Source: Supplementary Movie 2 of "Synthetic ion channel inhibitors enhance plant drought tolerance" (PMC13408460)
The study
The authors test two synthetic compounds, NS5806 and its analogue UA49, as candidate blockers of plant voltage-dependent potassium channels, and study their effects on the stomata of Arabidopsis thaliana. Each stoma is a pore between two guard cells.

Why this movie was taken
It is one of three matching recordings (solvent control, NS5806, UA49) of cytosolic calcium in guard cells. This is the NS5806 one. Strips of lower leaf epidermis from plants expressing the FRET calcium sensor NES-YC3.6 were kept in the light for 3 h beforehand to open the stomata. NS5806 (10 µM, final DMSO 0.2%) was added at 0 s. False colour shows the cpVenus/CFP ratio: a higher ratio means higher cytosolic calcium. The legend describes the scale as black (low) to white (high), but the frames look dark purple to yellow, so the exact colour scale is unsure. Single cropped panel; the printed clock runs from -600 to 600 s, one image every 5 s. The legend gives a 20 µm scale bar, but none is evident in the first and last frames.

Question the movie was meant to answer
Does cytosolic calcium in guard cells change after the compound is added, and if so when, in which cells, and for how long?

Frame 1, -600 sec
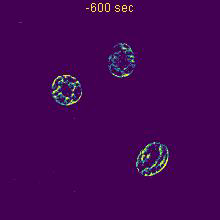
Three stomata lie in this epidermal strip, each a pair of guard cells that opens or closes the pore between them by changing turgor. In light, proton pumps hyperpolarise the plasma membrane, K⁺ enters through inward channels, and water follows. To close, anion efflux depolarises the membrane and K⁺ leaves through outward channels such as GORK. Cytosolic calcium links these states: in other work, its rises suppress inward K⁺ channels and proton pumping and activate anion channels. NS5806, a candidate K⁺-channel blocker, will be added in ten minutes, and NES-YC3.6, confined to the cytosol, will report whether calcium follows.

For now the cells are untreated. The sensor outlines thin cytosol pressed against the cell edges, with strands bordering dark gaps that are probably vacuole and chloroplasts. The dark centres of the stomata fit pores opened by light, though the pore lips are not resolved. Ratio is patchy within every pair and generally lower in the uppermost stoma, so the starting levels may differ between stomata; in such thin cytosol, though, pixel noise can mimic local calcium differences. The neighbouring pavement cells give almost no signal, probably from weak sensor expression or masking, so their calcium cannot be judged. One frame cannot show whether resting calcium is steady or oscillating.

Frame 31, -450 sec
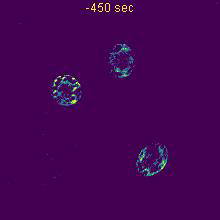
The guard cells are drifting toward a lower ratio before any compound arrives, without a clear calcium transient. The decline is clearest in the lowermost stoma, whose cytosolic rims dim and break up. The uppermost brightens briefly at its two ends, where the paired cells meet, then fades over about the first 100 s and stays low. The left stoma dims less and keeps small high-ratio patches, increasingly on one side.

Calcium may be settling after mounting or the start of illumination, as pumps return it to the vacuole, ER and apoplast. However, cpVenus bleaching faster than CFP would also lower the ratio, and focus drift could explain the broken rims. The shifting patches are probably moving cytoplasm or pixel noise. In other work with this sensor, guard cells of freshly prepared strips often show spontaneous transients, whereas those of already open stomata do not (PMC9313475); none is evident here. The stomatal outlines hardly change, so no large turgor change is visible. The baseline is therefore not yet steady, and it differs between stomata.

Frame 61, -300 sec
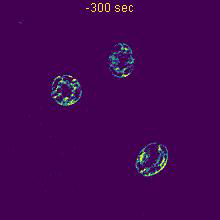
The guard cells probably keep near-resting calcium here, even though the ratio rises in all three stomata together within about 10 s, between -410 and -400 s, still without compound. The same step restores their thin cytosolic rims: the lowermost stoma regains a nearly closed outer edge and a line of cytosol along one side of the pore. Mature guard cells of most seed plants have no working plasmodesmata to their epidermal neighbours (PMC9917297), so separate stomata would need a shared stimulus to raise calcium in step. With the rims sharpening too, recovered focus is the simpler explanation, although a small shared calcium rise cannot be excluded. The earlier decline was then probably largely focus drift as well, since bleaching would not reverse.

Afterwards the left and lowermost stomata hold roughly steady, while the uppermost loses part of its gain and fluctuates at a lower ratio. No sustained transient stands out, and the unchanged outlines show no large turgor change. A calcium response to NS5806 must therefore exceed these shared jumps.

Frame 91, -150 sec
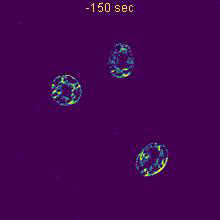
The guard cells hold calcium near rest, with no sustained transient in any pair and outlines that show no clear turgor change. This fits stomata kept open by light: Ca²⁺-ATPases and vacuolar exchangers probably balance the leak into the cytosol, so anion channels would get little calcium drive towards closure.

The uppermost stoma is the least steady. Its flanks fade, while the end facing the lowermost stoma looks brighter around -225 to -200 s and then partly dims. Both guard cells meet there, so a local calcium rise is possible, but cytosol shifting through the focal plane is as likely, since the change does not spread along the cells. In the left stoma, high-ratio patches move without an overall rise, probably as cytoplasm and organelles shift. The lowermost keeps a high-ratio rim along one guard cell's outer edge; such a lasting one-sided rim could be slight cpVenus/CFP misalignment rather than a calcium microdomain.

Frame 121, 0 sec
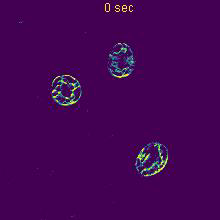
The guard cells reach the moment of NS5806 addition without a sustained calcium transient, so this is still the untreated state; the compound has had no time to act. Between about -110 and -95 s the cytosolic rims sharpen in all three stomata and the ratio steps up together. The left and lowermost pairs largely keep this gain; the uppermost loses about half of it along its flanks and keeps more at the end nearest the lowermost stoma. As with the earlier shared step, better focus is likelier than a synchronised calcium rise, because fine structure returns too: cytosol now rings the left pore, and strands cross to the outer edge between dark spaces, probably vacuole and chloroplasts. The lowermost pair flickers higher near -30 s but settles within about 10 s.

The brightest outer rims tend to face the same side of the strip in all three stomata, which favours a constant channel misalignment over calcium microdomains. Stable outlines show no large turgor change. The reference for NS5806 is therefore this slightly raised, uneven level, not the dimmer one at -150 s.

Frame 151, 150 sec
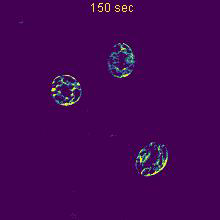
The uppermost stoma produces the first clear calcium rises after NS5806, one guard cell at a time. The cell facing the left stoma jumps within 5 s at 75 s, along its outer flank and at one end, and is back at its starting level by 95 s. The opposite cell then climbs from about 95 s, peaks near 135 s at roughly twice its starting level, far above anything it showed before treatment, and has partly fallen by 150 s. Such rises fit separate calcium entry or store release in each cell, followed by pumping. The stoma stays in place while its cells alternate, so movement is a poor explanation.

The other two stomata show no such response: the left pair only rearranges its high-ratio patches and, like the lowermost, dims slightly. In the matching solvent recording one of three stomata also fired brief transients, both before and soon after addition, so these first signals alone cannot be assigned to the compound.

If NS5806 blocks K⁺ channels, changed membrane voltage could alter calcium entry; in other work, hyperpolarising pulses raise guard-cell calcium (PMC6771588). No voltage is measured here. Stable outlines show no clear turgor loss.

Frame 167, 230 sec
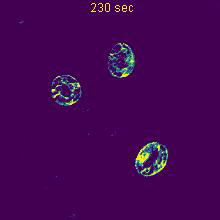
The lowermost stoma now raises calcium, first in one guard cell and then in the other. The cell facing away from the left stoma climbs from about 195 s, peaks near 215 s and drops back partway at 220 s. Its partner changes little until 215 s, then within 15 s its ratio more than doubles along the whole cell facing the left stoma, the strongest rise so far. It is greatest mid-cell, where cytoplasm probably thickens around the nucleus. The left stoma shows no comparable rise, so a field-wide focus shift is unlikely. Calcium has probably entered through plasma-membrane channels and been amplified by store release, but the ratio cannot separate these sources.

The uppermost stoma brightens in both cells around 190-200 s. The cell facing the left stoma then falls back to its starting level by 230 s, while its partner stays at about twice its own. Unsynchronised onsets suggest that each cell has its own threshold. Brief spontaneous transients also occur in the solvent recording, so persistence will matter more than any single peak. Stable outlines show no clear turgor loss.

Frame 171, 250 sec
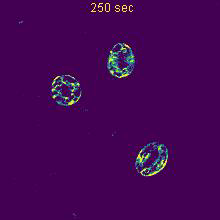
The lowermost stoma's guard cell facing the left stoma is already bringing its calcium back down, so the rise at 230 s was a brief transient rather than a lasting plateau. The mid-cell ratio falls stepwise and by 250 s only strands and small patches stay high, while the partner cell stays modestly raised, mainly along its outer rim. Roughly 15 s of rise and 20 s of decay fit a short burst of calcium entry or release, followed by uptake into vacuole and ER and export by Ca²⁺-ATPases and exchangers. Cytoplasm moving out of focus could mimic part of this fall, but the other stomata do not dim with it.

In the uppermost stoma, the guard cell facing the left stoma now brightens along its flank, most steeply between 240 and 250 s. The opposite cell dips at 240 s but stays at about twice its starting level, so the two now overlap rather than strictly alternate. The left pair only rearranges its patches. Outlines are stable, so no turgor loss is visible yet.

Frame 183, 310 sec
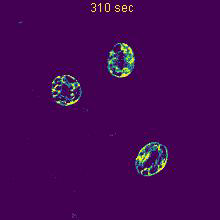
The lowermost stoma now produces repeated calcium transients: the guard cell facing the left stoma rises again to a second peak near 270 s, about 40 s after the first, returns to its starting level by 285-300 s and climbs once more by 310 s. The rise at 230 s was therefore the first of a series, not a lone burst. Such cycling would fit channel entry or store release that raises calcium until pumps and exchangers clear it, and then restarts. The partner cell peaks with it near 270 s, so the two may share a trigger, but it is still falling at 310 s as the first cell rises.

In the uppermost stoma, the guard cell facing the left stoma fades after 265 s and is low by 295 s, then starts to rise at 310 s. The opposite cell gains from about 270 s and reaches its highest level so far by 310 s, so its calcium no longer returns to rest.

The left stoma is not wholly silent: its guard cell facing away from the other stomata brightens between about 255 and 275 s, peaking near 265 s, while its partner stays flat. This single-cell change could be a weak transient, although it follows strands and rim and may include cytoplasm moving into focus. Stable outlines show no clear turgor loss.

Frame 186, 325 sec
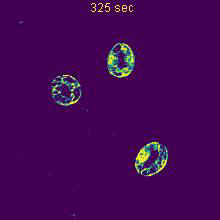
The lowermost stoma's guard cell facing the left stoma is driving its calcium higher, in its strongest transient so far. Its mid-cell ratio builds over 15 s from separate patches to an almost continuous high area, and by 325 s the rise reaches its outer rim and both ends. The partner gains only slightly, mainly along its outer rim. Calcium entry or store release is probably outrunning the pumps, most visibly where cytoplasm is thick, although the patch may be at the top of the display scale, hiding the true peak. This high comes about 55 s after the one near 270 s, so the transients repeat without a fixed period.

In the uppermost stoma, the guard cell facing the left stoma rises steadily from about 305 s while its neighbour dips at 315 s and recovers, so both are raised together by 325 s. The left pair does not rise with them, so a field-wide focus shift is unlikely, and NES-YC3.6 shows no common response. Outlines remain stable, without visible turgor loss.

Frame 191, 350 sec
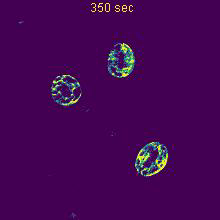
The guard cells facing the left stoma, one in each of the other two pairs, now clear calcium, but at different speeds. In the uppermost stoma that cell peaks at 330 s and loses most of its rise by 345-350 s. In the lowermost stoma the corresponding cell starts to fall after 330 s, its mid-cell patch shrinks to scattered high spots, and by 350 s it still holds more than half of its rise. The rapid fall fits closing entry or release channels, with Ca²⁺-ATPases and vacuolar exchangers probably removing the excess; the slower one suggests that some entry or release continues.

Their partners behave differently: the lowermost partner gains from about 340 s along its outer side, and the uppermost partner stays high throughout. Both pairs thus shift toward the same side, but the left stoma shows no matching shift and the stomata do not move, so control cell by cell is likelier than misalignment. Outlines are stable, so these rises have not produced visible turgor loss.

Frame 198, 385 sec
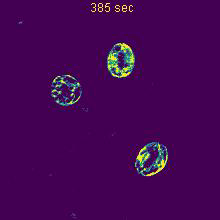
The uppermost stoma now raises calcium in both guard cells, its broadest rise so far. The cell facing the left stoma stays low until about 370 s, recovers over 375-380 s, then jumps by 385 s along its length. Its partner is high at 360-370 s, dips, and rises again in the same last step. Entry or store release has probably restarted in both cells, faster than pumps and exchangers can clear it. A shared trigger, such as apoplastic calcium or a voltage change, is possible.

In the lowermost stoma, the cell facing the left stoma dims by 370 s and regains high patches by 385 s, while its partner peaks near 375 s and then eases, staying high mainly along its outer rim. Both pairs favour the same side at 370 s, but the left stoma tends the other way, so channel misalignment does not explain the contrast between sister cells. The left pair shows no rise of comparable size, and stable outlines show no turgor loss.

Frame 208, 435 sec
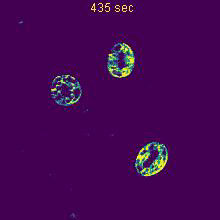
The lowermost stoma now holds calcium raised in the guard cell facing the left stoma instead of returning to rest between peaks. Its mid-cell ratio builds by 390-395 s and is highest near 410 s, then breaks into patches by 435 s, but the cell as a whole stays at more than twice its untreated level throughout. Earlier transients in this cell fell back to or near the starting level, so entry or store release now probably restarts before the pumps and exchangers finish. Its partner fluctuates with it until 430 s, then at 435 s its high ratio spreads inward from the outer rim, which is more than a rim artefact.

In the uppermost stoma, the guard cell facing the left stoma fluctuates, with highs near 390 and 415 s and a low by 435 s, while its partner stays high throughout. There entry or release probably keeps pace with the pumps, giving a more sustained elevation.

The left pair gains only a small high spot at its outer edge from about 410 s; it does not spread, so local cytoplasm or noise is likelier than a calcium wave. Outlines show no clear turgor loss.

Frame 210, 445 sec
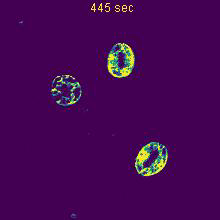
The uppermost stoma launches another calcium rise in both guard cells, at least as broad as the one at 385 s. The cell facing the left stoma stays patchy until 440 s, then within 5 s its ratio climbs along its flank and into the end nearest the lowermost stoma; its already high partner rises in the same step. Both outer flanks gain together, which misalignment or tilt would not readily produce. Calcium entry or store release has probably restarted faster than pumps can clear it, perhaps through a shared voltage or apoplastic trigger.

In the lowermost stoma, the cell facing the left stoma rebuilds its mid-cell high by 440 s and consolidates it by 445 s, while its partner peaks at 440 s and becomes patchier. This renewed rise starts from an already raised level, so fluctuations now ride on a sustained elevation.

The left pair only rearranges its patches, so the strong response remains stoma-specific. Stable outlines show no clear turgor loss.

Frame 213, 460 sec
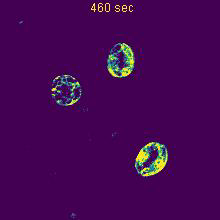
The uppermost stoma's paired guard cells rose together, but they now clear calcium at different rates. The cell facing the left stoma stays high along its flank until 455 s, then drops within 5 s, sparing mainly the end nearest the lowermost stoma; its partner dims only modestly. A shared trigger could still have started the rise, but entry, release or pump activity probably differs between the two cells afterwards.

The lowermost stoma moves the opposite way, which argues against a field-wide focus change. Its cell facing the left stoma keeps the mid-cell high for about 20 s, longer than the first burst at 230 s, while its partner regains a broad high area along its outer side by 460 s. With both cells raised together, this is among the stoma's broadest rises, and tilt explains it poorly. Display saturation may hide further increases.

The left pair still only rearranges its patches, and the outlines show no clear turgor loss.

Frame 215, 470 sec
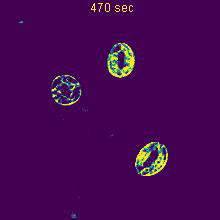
The uppermost stoma returns to high calcium in both guard cells almost immediately. The cell facing the left stoma regains a high ratio along its flank by 465 s and keeps it at 470 s, while its partner becomes high along nearly its whole length. Renewed entry or store release could outpace the pumps this quickly, but so fast a reversal means that the fall at 460 s, which I read as differing clearance, may have been partly a brief loss of focus.

Focus does sharpen here: the left stoma's rim becomes more continuous, and dark spots, probably chloroplasts, stand out in the lowermost pair. Yet the left pair's interior gains no ratio, so sharpness alone poorly explains the uppermost rise.

In the lowermost stoma, the mid-cell high breaks into patches by 470 s while its partner stays broadly high, so both cells remain elevated rather than clearing fully. The clearer pores fit better focus; unchanged outlines show no turgor loss.

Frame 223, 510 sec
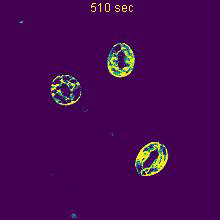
Both strongly responding stomata now hold calcium raised, with fluctuations on top instead of full returns to rest. In the lowermost stoma, the cell facing the left stoma rebuilds its mid-cell high by 480-485 s, breaks into patches around 495-500 s and recovers by 510 s; its partner peaks near 490 s and dips with it before recovering. Entry or store release probably restarts before the pumps and exchangers finish clearing, although display saturation may hide larger swings.

In the uppermost stoma, the cell facing away from the left stoma reaches its highest level so far near 500 s. Its partner dips near 485 s, recovers and stays high until 505 s, then both dim by 510 s as the lowermost pair brightens, which argues against a field-wide focus change.

The left pair also brightens from about 495 s, first in the guard cell facing the other stomata, which falls back by 510 s, then in the cell facing away, which is still rising. The high ratio stays on cytosolic strands and rim, so sharper focus or moving cytoplasm may contribute, but the separate timing of the two cells makes a weak calcium rise plausible. Stable outlines show no clear turgor loss despite the prolonged elevation.

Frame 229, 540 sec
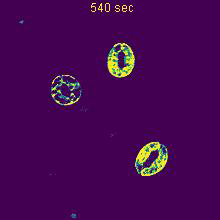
The uppermost stoma refills with calcium in both guard cells and becomes more even than before. They change little until 520 s, then the ratio climbs over the next 15-20 s, most strongly toward the end nearest the lowermost stoma. The cell facing the left stoma reaches its highest level so far, while its partner regains much of its level but not its high at 500 s. This slower filling, without the earlier dips, suggests that calcium entry or store release stays ahead of the pumps and exchangers rather than restarting in bursts.

In the lowermost stoma, both cells remain high. The one facing the left stoma dips at 520 s, then fills broadly by 540 s, while its partner becomes somewhat more mottled, through a lower cytosolic ratio or organelles interrupting the cytosol. Display saturation hides how far either pair is still rising.

In the left stoma, the guard cell facing away peaks at about 520 s, at nearly twice its level of half a minute earlier, and has mostly recovered by 535-540 s; its partner does not follow. This looks like a weak, brief calcium transient in one cell, unlike the lasting elevation in the other stomata. Its fall also makes focus a poor explanation for the uppermost rise. Outlines still show no clear turgor loss.

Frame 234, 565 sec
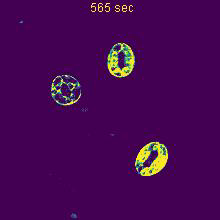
The lowermost stoma now reaches its highest calcium so far in the guard cell facing away from the left stoma. That cell stays mottled until 545 s, then fills from about 550 s, and by 560-565 s its middle is almost continuously high. Calcium entry or store release probably exceeds pumping throughout this cell, though display saturation hides the true level. Since this fills areas that were mottled before, the mottling was at least partly cytosol at lower ratio. Its partner also gains at 550-555 s, to its own highest level so far, then becomes a little patchier by 565 s, so the stoma's stronger response has shifted from one cell to the other.

The uppermost pair holds high calcium, then eases slightly by 560-565 s, mainly beside the pore and where dark gaps open near the end facing the lowermost stoma. Pumps may be catching up, or organelles may be moving into focus.

The left pair still shows only strands and rim, with no transient in this interval. Outlines stay stable, so minutes of raised calcium have not yet caused visible turgor loss.

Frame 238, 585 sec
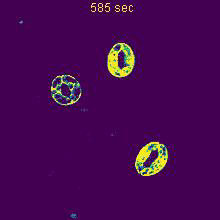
The uppermost stoma's guard cell facing the left stoma now shows its strongest calcium rise. It wavers until 575 s, then fills within 10 s to an almost continuous high ratio, sparing mainly its end away from the lowermost stoma, while its partner stays lower beside the pore. The easing at 565 s was therefore a brief dip, not the start of recovery, and entry or store release has probably outrun the pumps again.

In the lowermost stoma, the cell facing away declines gradually from its peak after 570 s and is patchy by 585 s, as its partner refills from a dip at 570 s; the two end almost equal. This probably reflects partial clearance, not a return to rest. Both pairs swing toward the same side, but the left pair brightens earlier and differently, so misalignment is a weak explanation.

In the left stoma, the guard cell facing away rises again within 5 s at 570 s and mostly recovers by 580 s, while its partner gains more slowly. Like the change at 520 s, this may be a brief, weak transient, though both cells also sharpen along rims and strands. Outlines show no clear turgor loss.

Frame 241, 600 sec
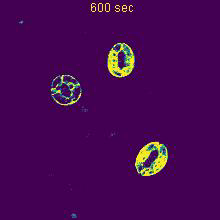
The two strongly responding stomata end the recording with calcium still high in both guard cells, so ten minutes of NS5806 closes without a return to rest. In the uppermost stoma, the cell facing the left stoma stays high but opens a row of dark spots beside the pore by 595-600 s. These are probably chloroplasts coming into focus, with slight clearance possible. In the lowermost stoma, the cell facing the left stoma holds its high, while its partner partly refills at 590-595 s, confirming that its break-up at 585 s was not recovery.

The left pair thins to rims and strands after only weak, brief rises, mainly in one cell near 265, 520 and 570 s. The first clear rises were in the uppermost pair between 75 and 140 s, followed by the lowermost pair from about 195 s. Repeated transients then merged into sustained elevation, probably as entry or store release outpaced the pumps. The matching solvent recording shows brief transients in one stoma but no sustained elevation, so the lasting rise is probably a compound effect. K⁺-channel block as its cause remains speculative: other K⁺-channel inhibitors, the catechins CG and GCG, reduced guard-cell calcium oscillations instead (PMC9313475). Outlines show no clear turgor loss, so any closure would be later or too small to resolve.

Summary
Guard cells set pore width through turgor. Closure needs K⁺ and anion efflux, and in other work raised cytosolic calcium promotes it by activating anion channels and inhibiting proton pumps and inward K⁺ channels. From -600 to 0 s the three pairs kept an uneven ratio without a sustained transient; shared steps near -400 and -100 s were probably refocusing. After NS5806, the uppermost stoma responded first: one guard cell jumped briefly at 75 s, and its sister peaked near 135 s at about twice its starting level. The lowermost pair followed, one cell from about 195 s and the other from 220 s, with highs in that second cell near 230, 270, 325 and 410 s. The uppermost pair rose broadly at 385 and 445 s. Full returns to rest became rarer: the uppermost stoma's cell facing away from the left stoma stayed raised from about 170 s, and both pairs were raised from about 440-470 s until 600 s, when their interiors were largely filled with high ratio. Entry or store release probably outpaced pumps and exchangers. The left stoma stayed at rims and strands, with weak, brief rises mainly in one cell near 265, 520 and 570 s. Outlines showed no clear turgor loss.

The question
The movie answers this largely. Cytosolic calcium rises lastingly after NS5806 in two of three stomata, eventually in all four of their guard cells. The first rises come at 75-140 s in the uppermost pair and from about 195 s in the lowermost. Transients merge into sustained elevation by about 470 s, still present at 600 s, so its full duration is unknown. Compare -600 s (rims and patches), 150 s (one uppermost cell just past its peak), 350 s (partial), 470 s (broad) and 600 s (nearly filled). The third stoma shows only weak, brief changes. In the solvent recording one of three stomata fires brief transients before and after addition, but none stays raised; in the UA49 recording all three rise, from about 90-200 s, and stay raised. The early brief peaks could therefore be spontaneous, whereas the sustained elevation is probably a compound effect. Three stomata per recording remain few, and display saturation hides the peaks.

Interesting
First, the left stoma lacked the sustained response although it shared the strip. It may differ in age, compound access, viability or resting voltage, or lie at a different focal depth. I am confident of the difference, not its cause; its weak single-cell rises resemble transients seen without compound, or may partly reflect focus. Viability staining, z-stacks and a later pulse of external calcium would test it.

Second, paired guard cells sometimes rose together and sometimes separately before both became elevated. This could mean a shared trigger with cell-specific thresholds or clearance. Confidence is moderate: the stomata hardly move, and their side-to-side swings do not match one another, so channel misalignment is unlikely to explain the alternation. Unsaturated ratio traces per cell, with separate CFP and cpVenus channels, would test it; calcium-entry blockers or low external calcium could then identify the source.

Third, minutes of high ratio brought no clear turgor loss. In other work, ABA-treated stomata that showed a calcium rise were half closed within about 5 minutes (PMC6771588). Closure may lag here, or blocked K⁺ efflux might uncouple calcium from closure; the latter is speculative. Catechins that inhibit guard-cell K⁺ channels reduced calcium oscillations (PMC9313475), so channel block alone does not predict a rise. Longer recordings with bright-field apertures, including *gork* mutants and an ABA challenge, would help. An in vitro test of NS5806 on the sensor would exclude a direct optical effect.

